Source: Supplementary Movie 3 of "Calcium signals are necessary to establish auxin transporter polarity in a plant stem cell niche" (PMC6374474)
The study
The authors image the inflorescence shoot apical meristem (SAM) of Arabidopsis, using fluorescent reporters, calcium inhibitors and mechanical perturbation, to ask how calcium, mechanical signals and the auxin transporter PIN1 are related.

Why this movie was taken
Most SAMs in the study were cut from the plant. Here the SAM stays on an intact plant, as a comparison; flowers and floral primordia blocking the view were removed, and the SAM was imaged under water with a 40x objective. No inhibitor or deliberate mechanical stimulus is described. The plant expresses R-GECO1, a reporter of cytoplasmic calcium that is brighter when calcium is higher. Single panel, 2D confocal time lapse, intensity colour-coded (dark blue low, through purple and orange, to pale yellow high). The separate bodies in view are not labelled. The printed clock, read as h:min:s, runs from 00:00:00 to 03:04:30. The frame interval for this movie and the scale bar length are not stated.

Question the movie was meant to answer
Does the calcium signal in a SAM on an intact plant change over time without deliberate stimulation, and if so, where, when and for how long?

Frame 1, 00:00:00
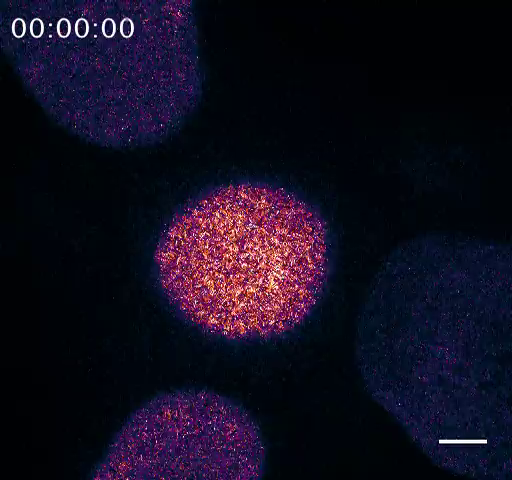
The shoot apical meristem at the tip of this flowering stem is a dome of small dividing cells. Its central stem cells renew themselves, while its flanks produce flower primordia where the transporter PIN1 directs auxin to accumulate. The central rounded body is probably this dome, and the three bodies cut off by the field edge are probably young flower buds left after dissection, though none is labelled.

Plant cells normally hold cytoplasmic calcium near 100 nM by pumping it into the vacuole, ER and cell wall. Opening channels, including mechanically gated ones, lets it rush back in, and pumps then restore the low level. R-GECO1 brightens when it binds that calcium. With the plant intact and no deliberate stimulus, the experiment asks whether the meristem raises calcium on its own.

At the start, the reporter is bright across the whole presumed meristem, with no single cell or sharp front standing out, while the neighbouring bodies are much dimmer and unequal. This could be resting calcium, or a rise lingering from dissection and immersion. The difference between bodies may equally reflect reporter expression or depth in the optical plane, so one frame cannot establish a calcium difference; changes within each body over time will be more informative.

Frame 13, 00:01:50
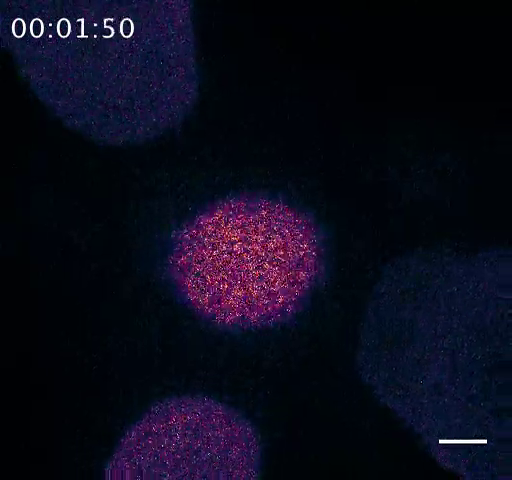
Single cells or small clusters in the presumed meristem appear to raise calcium briefly while the tissue as a whole dims. A roughly cell-sized patch near the flank is bright at 1:10 but not at 1:00 or 1:30; another, nearer the centre, is bright at 1:30 and gone by 1:50. Each lasts less than about 40 s, and no wave spreads from either. Their compactness fits local channel opening followed by pumps clearing the calcium, though what triggered them is unknown, and two isolated flashes do not establish a pattern.

The overall decline is gradual and fairly uniform across the meristem, and the neighbouring bodies dim slightly too. Calcium may be settling after dissection and immersion, but the meristem's cross-section also shrinks, so the optical plane has probably moved toward the dome's tip; together with possible bleaching, this means the dimming cannot be read as falling calcium alone.

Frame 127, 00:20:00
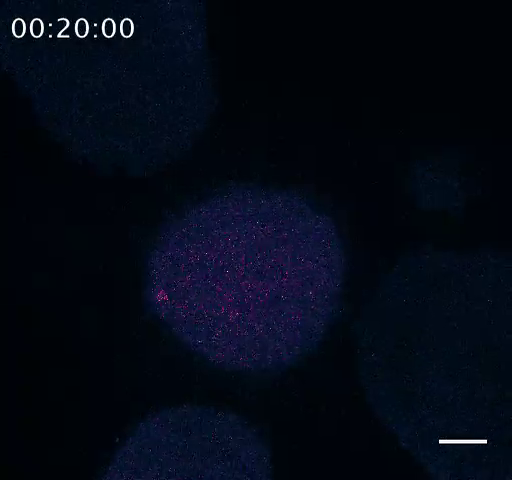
The meristem settles to a low, nearly even reporter level, while single cells on its flank and farther in keep raising calcium on their own. The dome dims quickly up to about 5 min, then more slowly, and is nearly level by about 15 min. Its optical section narrows, widens, narrows and widens again meanwhile, too fast for growth, so the intact stem is probably shifting through focus or being refocused. Because dimming continues whichever way the section changes, the focal shift I raised earlier cannot be the main cause. The neighbouring buds fade too, which fits either calcium being pumped back to rest after dissection and immersion, or bleaching; this interval alone cannot separate them.

The reporter still responds well. One off-centre cell flashes at 10:10 and an inner one at about 11:35, each for less than about 40 s. One spot on the flank fires twice: a cell or two there is bright at 7:00 to 7:40, and a stronger cell-sized patch appears between 18:50 and 19:05 and has weakened by 20:00. Repetition at one place suggests a locally excitable cell, perhaps stressed or injured by dissection. No wave spreads from these patches, and their trigger is unknown.

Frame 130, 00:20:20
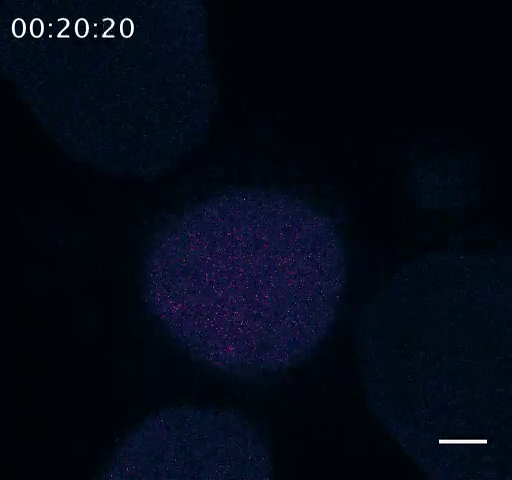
The flank cell that was fading at 20:00 has probably finished bringing its calcium back down, since its compact patch is gone 20 s later while the rest of the meristem stays at the same low, uneven level. The dome's outline and the neighbouring buds barely change, so a large focal shift is unlikely to explain the loss, although a small one could still move a single edge cell out of the plane. R-GECO1 releases calcium with a half-time of about 0.1 s in vitro (PMC3586699), so the fading, stepwise since about 19:25, most likely follows the cell's own clearance, with pumps and exchangers moving calcium into the vacuole, ER or cell wall. The whole rise lasted little more than a minute.

A faint cluster remains about one cell farther in, and a tiny spot appears near another edge. Both are close to the noise, so neither shows calcium passing to a neighbour. So far, this looks like a brief, local event with no tissue-wide response.

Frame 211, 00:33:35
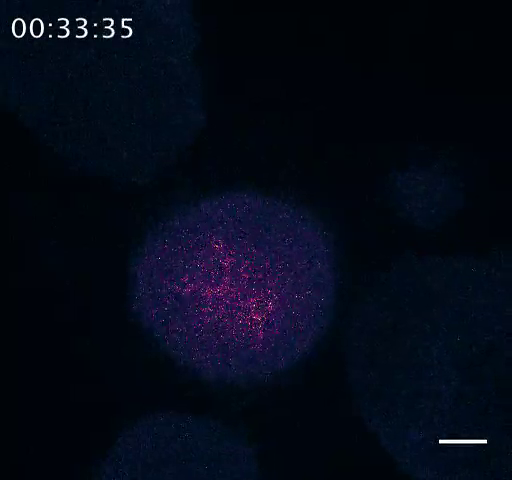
The meristem now raises calcium as a group of cells, in a slow event unlike the single-cell flashes. Two flashes come first: one near the centre at 22:35, brief as before, and one at the flank spot that was active at 19:05, which lights again from about 24:50 to 26:05 without recruiting its neighbours. From about 27:00 the inner dome brightens diffusely, on the other side of the dome's centre from that spot as much as on its own. By 29:15 a multicellular central patch stands out; it peaks at about 31:30 while the rim rises much less. At 33:35 the response has weakened and become more irregular, strongest off-centre.

The dome's outline hardly changes, so focus is an unlikely cause, and the rise shows that bleaching has not silenced the reporter. A rise lasting minutes suggests sustained or repeated calcium entry outpacing the pumps, probably coordinated between neighbours through plasmodesmata or cell-wall signals. Asynchronous cell spikes could look similar, and the trigger is unknown.

The large neighbouring bud shows a much fainter interior patch before the meristem peaks, but nothing visibly links the two.

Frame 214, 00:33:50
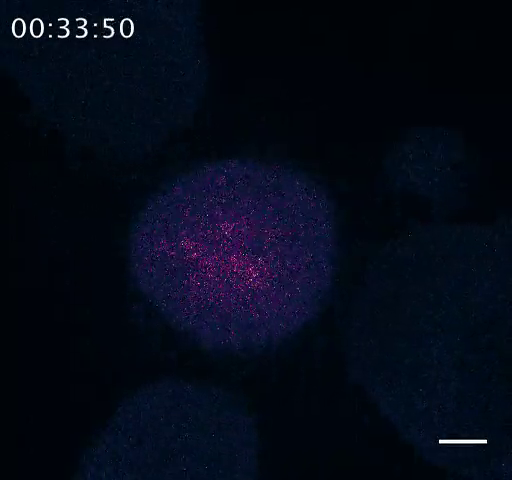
The meristem is still holding calcium up in the same off-centre group of cells, so the tissue-level rise that began around 27:00 has not yet been cleared. The dome and all its neighbours shift together by about the same distance within 15 s, far too fast for growth, so the stage was probably repositioned or the intact stem swayed. Allowing for that shift, the main clusters, one on each side of the dome's centre and one between them, sit in nearly the same places. The apparent movement of signal is therefore not a calcium wave.

Within the group, one flank cluster looks slightly stronger and the opposite one more diffuse, but these differences are close to the noise. Persistence over 15 s fits continuing calcium entry roughly balanced by pumping. If the shift was a real bend, it could stress the tissue, yet no prompt extra rise follows, and it cannot explain an elevation that started minutes earlier.

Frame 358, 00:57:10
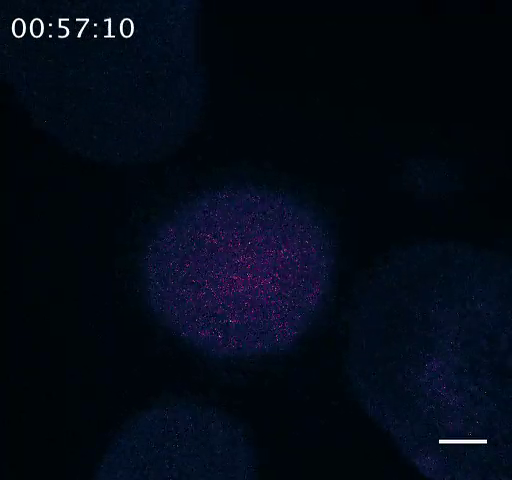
The meristem has cleared its first group response and then produced a much stronger rise that crosses nearly the whole dome as a wave. By 37:45 the central group is back near baseline, and several cells flash alone, at 36:25, 37:45, 39:30 and, on the flank facing the large bud, 41:30. From about 43:30 the inner dome and the half facing that bud brighten; at 44:20 one cell on the flank between the two nearer buds is brightest. By 45:00 the bud-facing half leads, by 46:10 the opposite flank does, and the rest of the rim follows. That crossing takes little more than a minute; the raised level is then nearly even, and the dome is low again by about 52:00.

The dome's outline is steady during the crossing and its neighbours do not flare, which argues against focus or illumination. Cells brightening in sequence fit relayed calcium entry between neighbours, through plasmodesmata or cell-wall signals. The inner brightening begins before the flank cell flashes, so that cell is not shown to start it.

At about 56:20 to 56:40 a cell on the same flank gives the strongest single-cell flash so far, ending as the inner dome brightens weakly again at 57:10. With one earlier pairing this could be coincidence. The large bud also has a patchy interior rise, faintly present at 41:30, though a shift in optical depth could contribute there.

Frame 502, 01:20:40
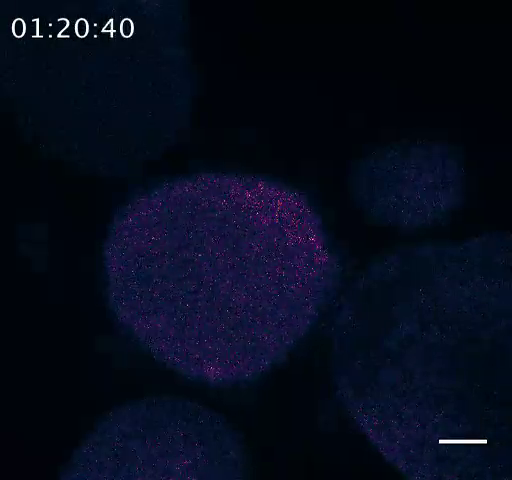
The meristem completes two more calcium rises, and both spread outward from near its centre. The weak inner rise at 57:10 is central at 58:10, a broad ring by about 59:25 and nearly dome-wide at about 1:00:10; the flank toward the upper bud peaks last, after 1:01, and the dome is low by 1:05:10. The next begins as a tiny central patch at 1:09:10, is clearly multicellular by 1:10:30, and becomes a ring whose centre dims by 1:15. By 1:16:55 the flanks are brightest, with one cell on the flank between the two nearer buds standing out, and at 1:20:40 mainly one flank arc remains. Spread from centre to rim takes about 2.5 min in the first rise and 5 min in the second, slower than the crossing at 0:45.

This order suggests that central cells clear calcium while cells farther out take it up, probably through relayed release via plasmodesmata or the cell wall, with a speed that depends on how excitable the cells are. The widening section and emerging small neighbour indicate a deeper optical plane late in the second rise, which may exaggerate the ring but hardly explains the flank brightening and later fading.

The four peaks so far, near 0:31:30, 0:45:40, 1:00 and 1:15:30, recur every 14 to 15 min, suggesting a refractory or refilling period. The lower bud shows edge-cell patches at 1:05:10 and 1:09:10 while the dome is low, so its activity seems separate.

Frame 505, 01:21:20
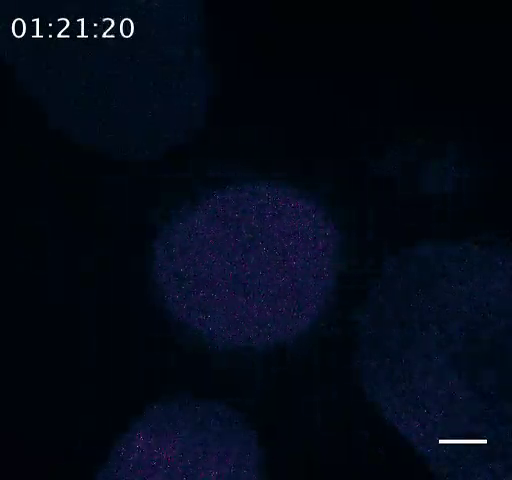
The meristem's flank cells are clearing the last of the outward-moving calcium rise. Between 1:20:40 and 1:21:00 the bright arc shrinks to a smaller patch on the same flank while the dome's outline holds still, so pumps there are probably outpacing entry, with some cells finishing before others.

Whether that patch then reached baseline cannot be judged. By 1:21:20 the dome's section is abruptly narrower, the small neighbour has almost vanished and all the bodies have shifted, so the optical plane now lies nearer the tip and probably misses those flank cells. This is far too fast for growth and was probably a refocus, which would fit the earlier idea that the stem had been rising through the plane. The inner dome in the new section is low and even, with no prompt response to the displacement.

The bud below the meristem shows a faint patch at 1:21:00 that is broader at 1:21:20, probably its own calcium activity, although the new depth could exaggerate it.

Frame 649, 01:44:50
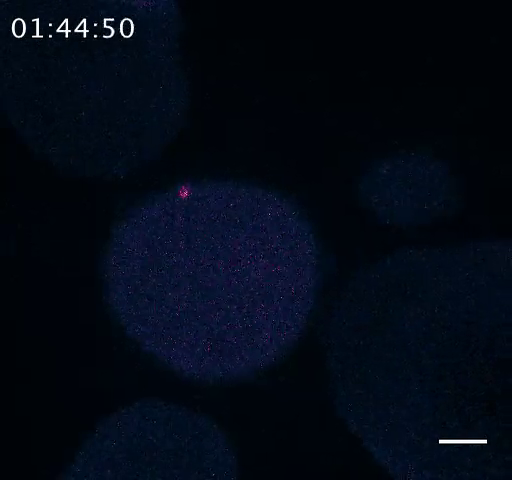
The meristem rests until about 1:29:10, then produces two linked calcium rises rather than one spreading patch. The first is central: a compact multicellular patch grows from about 1:31, peaks near 1:33:30 and has mostly faded by 1:37:00, leaving the rim low. The fading begins before the section narrows at about 1:36, so a change of depth is not its main cause. The second starts at about 1:38:15 as two cell-sized bright foci about halfway to the flank. Within a minute they merge into a strong crescent on the side away from the large bud, at its peak near 1:40; the signal then moves along that side toward the lower bud by 1:41:30 and is gone by 1:44:50, as pumps clear it.

The new foci suggest that cells off-centre can start a group rise themselves, although a weak signal from the central rise may have primed them. The lopsidedness suggests that other cells were less excitable or still recovering. I should loosen the 15 min rhythm: this central peak follows the last dome-wide peak by about 18 min, and both rises are weaker than those before.

At 1:44:50 one edge cell is sharply bright beside quiet neighbours, so a local rise need not immediately recruit the tissue. The lower bud's interior rise is gone by 1:25:10, leaving only an edge patch, while the meristem stays low.

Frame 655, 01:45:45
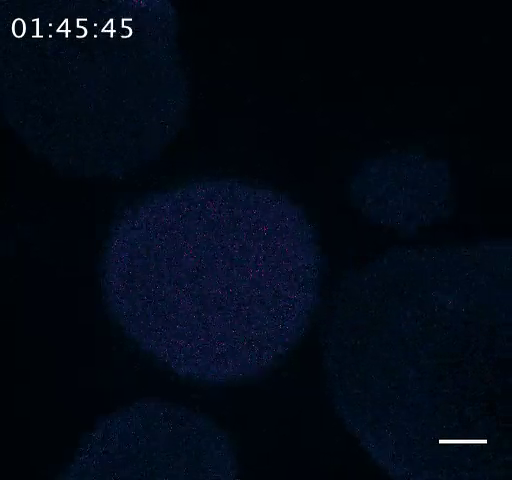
The flank cell that was bright at 1:44:50 has probably already cleared its calcium. Its patch is gone by 1:45:00 and does not return by 1:45:45. The dome's outline barely changes over those first 10 s, so focus is an unlikely cause, although a single edge cell could still slip out of the plane. Loss this fast, against minutes for the group rises, suggests one short burst of channel opening that the cell's own pumps and exchangers quickly reversed, rather than sustained entry shared among neighbours.

No adjacent cell brightens over the following 55 s, and the faint speckle across the dome changes from moment to moment like noise. This strengthens the view that one cell's spike need not recruit the tissue, though a slower response is not excluded. The meristem is otherwise at rest between group events.

The bud beyond this flank keeps a faint patch on its far side throughout, so its signal is separate from the meristem's spike.

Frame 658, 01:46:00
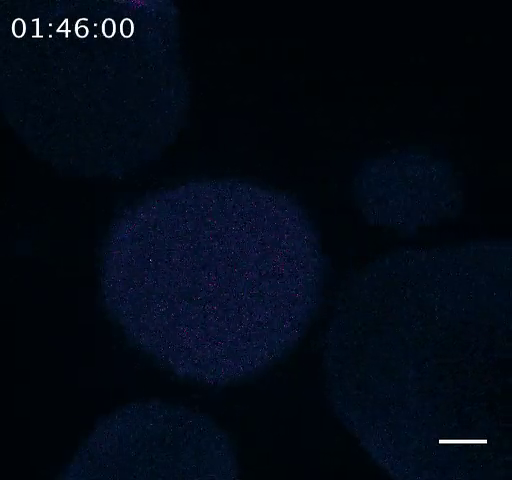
The meristem stays at rest over these 15 s, with cytoplasmic calcium low and no cell or group standing clearly above its neighbours. The faint specks across the dome rearrange between the two moments without keeping to any cell, and a slight cluster at the lower rim is no stronger than that flicker, so neither counts as a new calcium event. The flank cell that spiked at 1:44:50 stays quiet. More than a minute later, still no neighbour has answered it, which makes a delayed relay from that cell less likely.

Low reporter signal here probably means that pumps and exchangers are holding calcium down between group rises, rather than that the reporter has failed, since it responded strongly only minutes ago. Whether the cells are refractory or simply unstimulated cannot be told from rest alone. The upper bud keeps its small patch at the far edge, perhaps slightly stronger, while the meristem remains low, consistent with separate activity.

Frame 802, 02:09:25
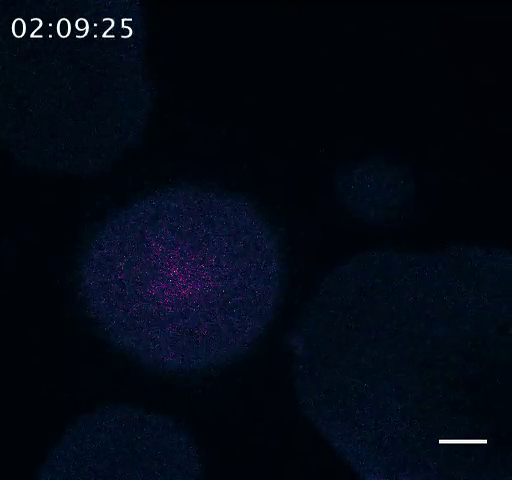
The meristem goes more than 20 min without a strong group rise, then begins another at its centre. In the meantime its cells are not silent. Single cells flash off-centre at about 1:53:45, 1:54:50 and 1:58:45, each without recruiting its neighbours, and the dome shows a faint, diffuse brightening that peaks near 1:59 and is gone by about 2:04. The section widens steadily through both its rise and its fall, so this was probably a weak or failed group rise rather than a focus change.

At 2:08:05 one cell about halfway to the flank is sharply bright just as the inner dome starts to brighten; it is quiet by 2:08:50, and by 2:09:25 a diffuse multicellular patch fills the inner dome while the rim stays low. Most group rises so far have started centrally, so central cells may reach the threshold for coordinated calcium entry more readily. The patch is not centred on the flashing cell, so that cell is not shown to be its source. This start comes about half an hour after the last strong rise began, so the interval has lengthened.

The large bud's surface facing the dome is repeatedly active at one spot, at 1:53:30, 2:00:00 to 2:01:10 and from about 2:05 to 2:07:50. The meristem's rise starts centrally rather than on that side, which argues against direct relay.

The section narrows after 1:46, then slowly widens as the small neighbour reappears, consistent with refocusing followed by stem elongation or drift. That gradual change cannot explain a central patch.

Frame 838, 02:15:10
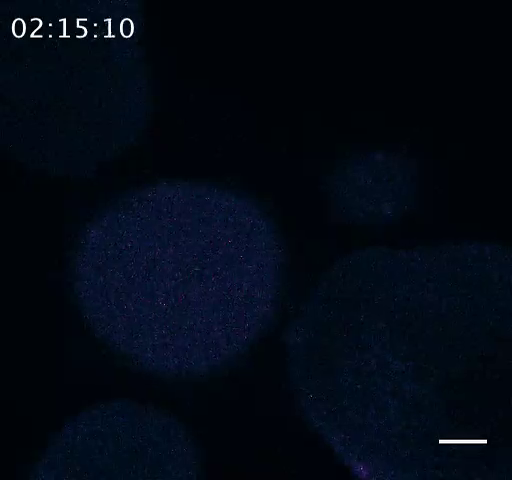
The meristem clears this calcium rise without passing it to the flanks, so a central start does not always recruit the dome. The group stays active at 2:10:45, with its strongest cells now slightly off-centre. It weakens by 2:11:25, is only faint by 2:12:40, and leaves about one cell's worth of signal at 2:13:15 before the dome is even at 2:14:30. No bright ring or arc forms, although these moments are close enough to catch spread as slow as the earlier events suggested. Outward recruitment is therefore conditional: probably entry was too weak, or the outer cells too unexcitable, for relay before pumps won. The section widens only slightly, so focus is an unlikely cause of the fading.

The neighbours act on their own schedule. The small one shows an edge patch at 2:10:45, 2:11:25 and 2:13:15. The large bud develops a faint interior patch by 2:14:30, then a stronger patch on its lower edge at 2:15:10, away from the now quiet meristem.

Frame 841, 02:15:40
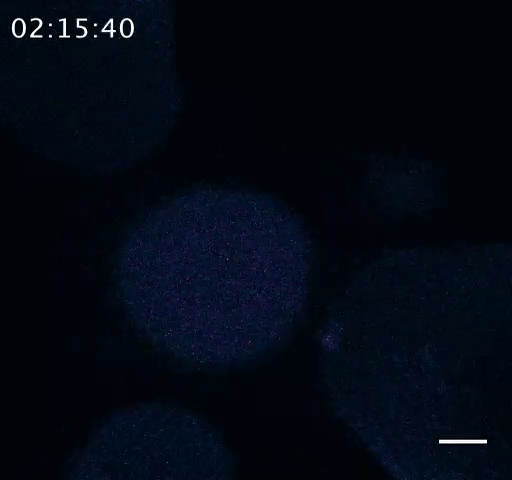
The large bud raises calcium in a second small group of edge cells, while the meristem stays at rest. A patch about a cell or two across, on the side facing the dome, is barely visible at 2:15:10, distinct by 2:15:30 and still present at 2:15:40. The bud's lower-edge patch brightens over the first 20 s, yet the tissue between the two does not. This suggests separate local channel openings rather than a spreading wave. An edge patch on this same side appeared at 2:05:30, so those cells may be repeatedly excitable, though I cannot tell whether they are the same cells.

By 2:15:40 all the bodies have shifted, the dome's section is narrower and the small neighbour has faded, probably a refocus toward the tip with recentring. The lower-edge patch's disappearance therefore cannot be read as clearance. The dome answers neither the facing bud cells nor the displacement within these few seconds, but a slower response remains possible.

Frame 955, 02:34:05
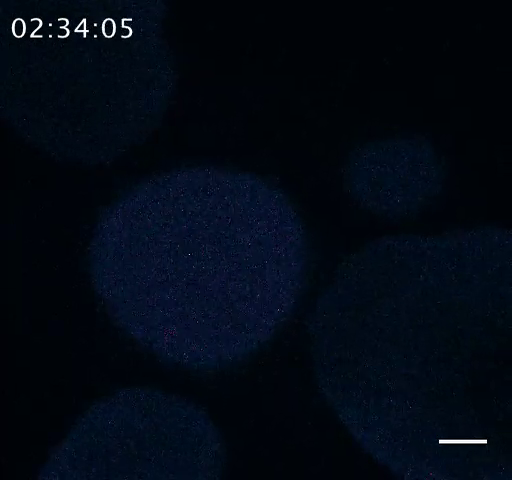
The meristem produces no clear group rise in these 18 min, while single cells still raise calcium on their own. Cell-sized patches light up off-centre at 2:19:00, nearer the flank toward the upper bud at 2:20:15, and strongly near the centre at 2:25:10; another is bright on the flank facing the lower bud at 2:34:05. The first three are gone within about 40 s and recruit no neighbours, so the trigger for single-cell channel opening is still active while the condition for group recruitment is apparently not met. The inner dome is very slightly brighter around 2:25, too weakly to call a group rise.

The large bud's cells facing the dome are active again and again, at 2:19:00, 2:22:10 and 2:24:05, and quiet between, and its lower edge flashes strongly at 2:24:05, 2:29:50 and 2:32:50. This fits repeated local excitation of surface cells. The dome gives no delayed answer to them or to the 2:15:40 displacement.

The dome's section widens steadily and the small neighbour re-emerges, again suggesting stem elongation or drift. The slight overall dimming may therefore reflect depth or bleaching as much as calcium.

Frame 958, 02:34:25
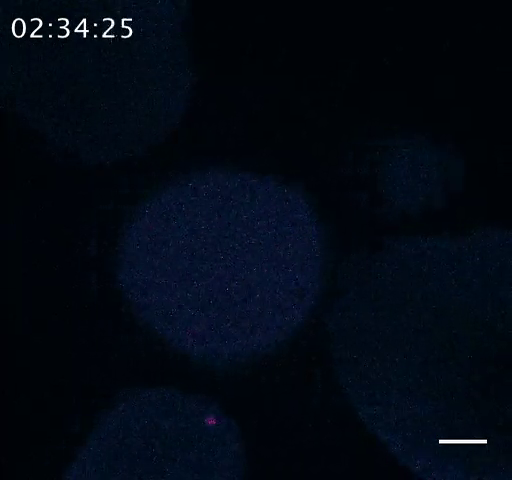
A cell near the edge of the lower bud, on the side facing the meristem, has probably just raised its calcium, while the meristem stays at rest. Its compact patch is the strongest signal in view at 2:34:25 and was absent 20 s earlier, and the surrounding bud cells stay low, which fits a brief local channel opening.

All the bodies have shifted together, the dome's section is narrower and the small neighbour has faded, so another refocus toward the tip with recentring is likely. The new plane could therefore have exposed a cell that was already active.

Allowing for the shift, the meristem's flank cell is still faintly bright in about the same place, so its calcium may be partly cleared, though the depth change could also dim it. That cell faces the lower bud, but one pair of events across a gap between organs may be coincidence and does not show signalling. The dome shows no prompt response to the displacement.

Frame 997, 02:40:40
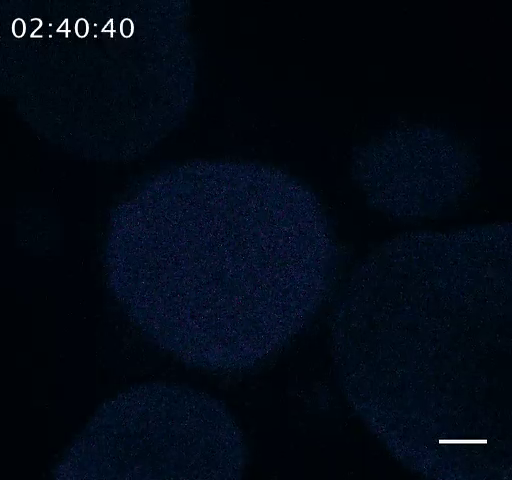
The meristem raises no group signal, but two of its cells flash alone, so single-cell excitability persists. By 2:35:40 the lower bud's bright cell and the faint flank cell facing it are no longer distinguishable, and neither returns in this interval. The lower bud's outline changes little over those first 75 s, so its cell probably pumped its calcium away, although a small depth change could hide a single cell. Neither organ shows a wider response, giving no support for signalling between the pair.

At 2:37:50 a cell on the flank toward the upper bud brightens, and at 2:39:05 a stronger cell-sized patch lights up inside the dome, away from that flank. Each is absent 20 to 40 s before and after, and the cells around them stay low, so channel opening is again local and quickly reversed. No central patch forms. The last group rise faded by 2:14:30, so the group-quiet spell has lasted about 26 min, as long as the longest earlier gap.

The dome's section widens and the small neighbour enlarges within 6 min, too fast for tissue growth. Stem elongation or drift is probably again carrying deeper tissue into the plane, without visibly triggering group calcium entry.

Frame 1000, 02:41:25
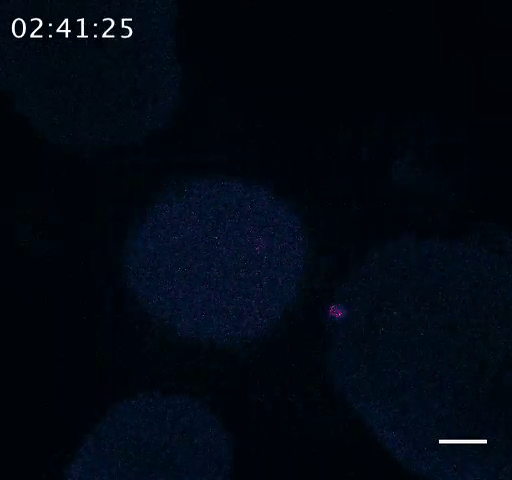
A surface cell of the large bud, on the side facing the meristem, has probably opened its calcium channels again. Its compact patch is absent at 2:40:40, present at 2:41:00 and slightly stronger at 2:41:25, while the bud cells around it stay low. Calcium entry is therefore probably outpacing the pumps for at least 25 s without recruiting neighbours. Cells on this side were also active at 2:05:30 and 2:15:30, which supports a repeatedly excitable spot, though not necessarily the same cell.

The dome's section narrows and the small neighbour fades in the same interval, so the plane has moved toward the tip and may have exposed a cell that was already active.

The meristem otherwise stays at rest, but one off-centre cell-sized patch is faintly bright at 2:41:25, with only a hint of it at 2:41:00. It may be a single-cell rise just starting. It lies inside the dome, not at the edge facing the bud cell, and nothing brightens between them, so coincidence is as likely as signalling.

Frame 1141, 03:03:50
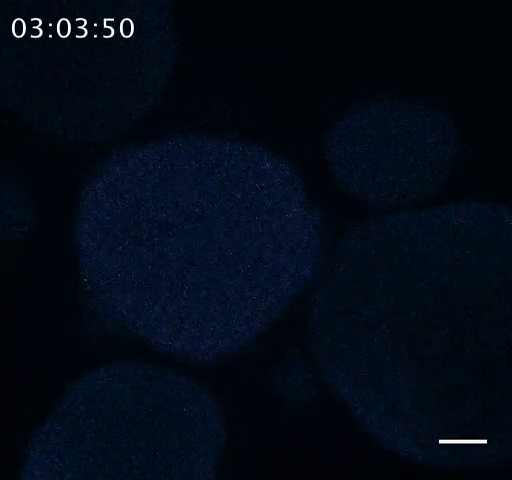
The meristem produces no group rise in these 22 min, but its single cells and the buds' surface cells keep raising calcium. The large bud's facing cell and the dome's faint off-centre patch are quiet by 2:42:00. At 2:43:20 a cell in the outer dome, on the side toward the large bud, is sharply bright; it is dim ten seconds later and gone by 2:44:00, with its neighbours hardly changed. A flank cell facing the same bud is bright at 2:46:30, and one on the flank toward the lower bud at 2:57:10. The reporter therefore still responds in the meristem itself, and bleaching cannot explain the missing group rises.

Bud cells fire in the same brief way: the large bud's facing spot at 2:48:50 and 2:54:00, its lower edge strongly at 2:47:30 to 2:48:50 and 2:57:10, the lower bud at 2:52:30, 2:54:00, 2:58:45 and 3:01:40, and the small neighbour at 2:57:10 and 3:01:40. Most last under a minute and none spreads across its organ, so these are probably separate bursts of channel opening.

About 49 min have passed since the dome's last group rise, longer than any earlier gap, so coordination or recruitment between cells may be waning while single-cell triggering persists. The dome's section widens and becomes more angular, and another small body, perhaps a primordium, emerges between it and the two buds. The plane is therefore probably deeper, so later activity in the tip's central cells could lie above it and be missed.

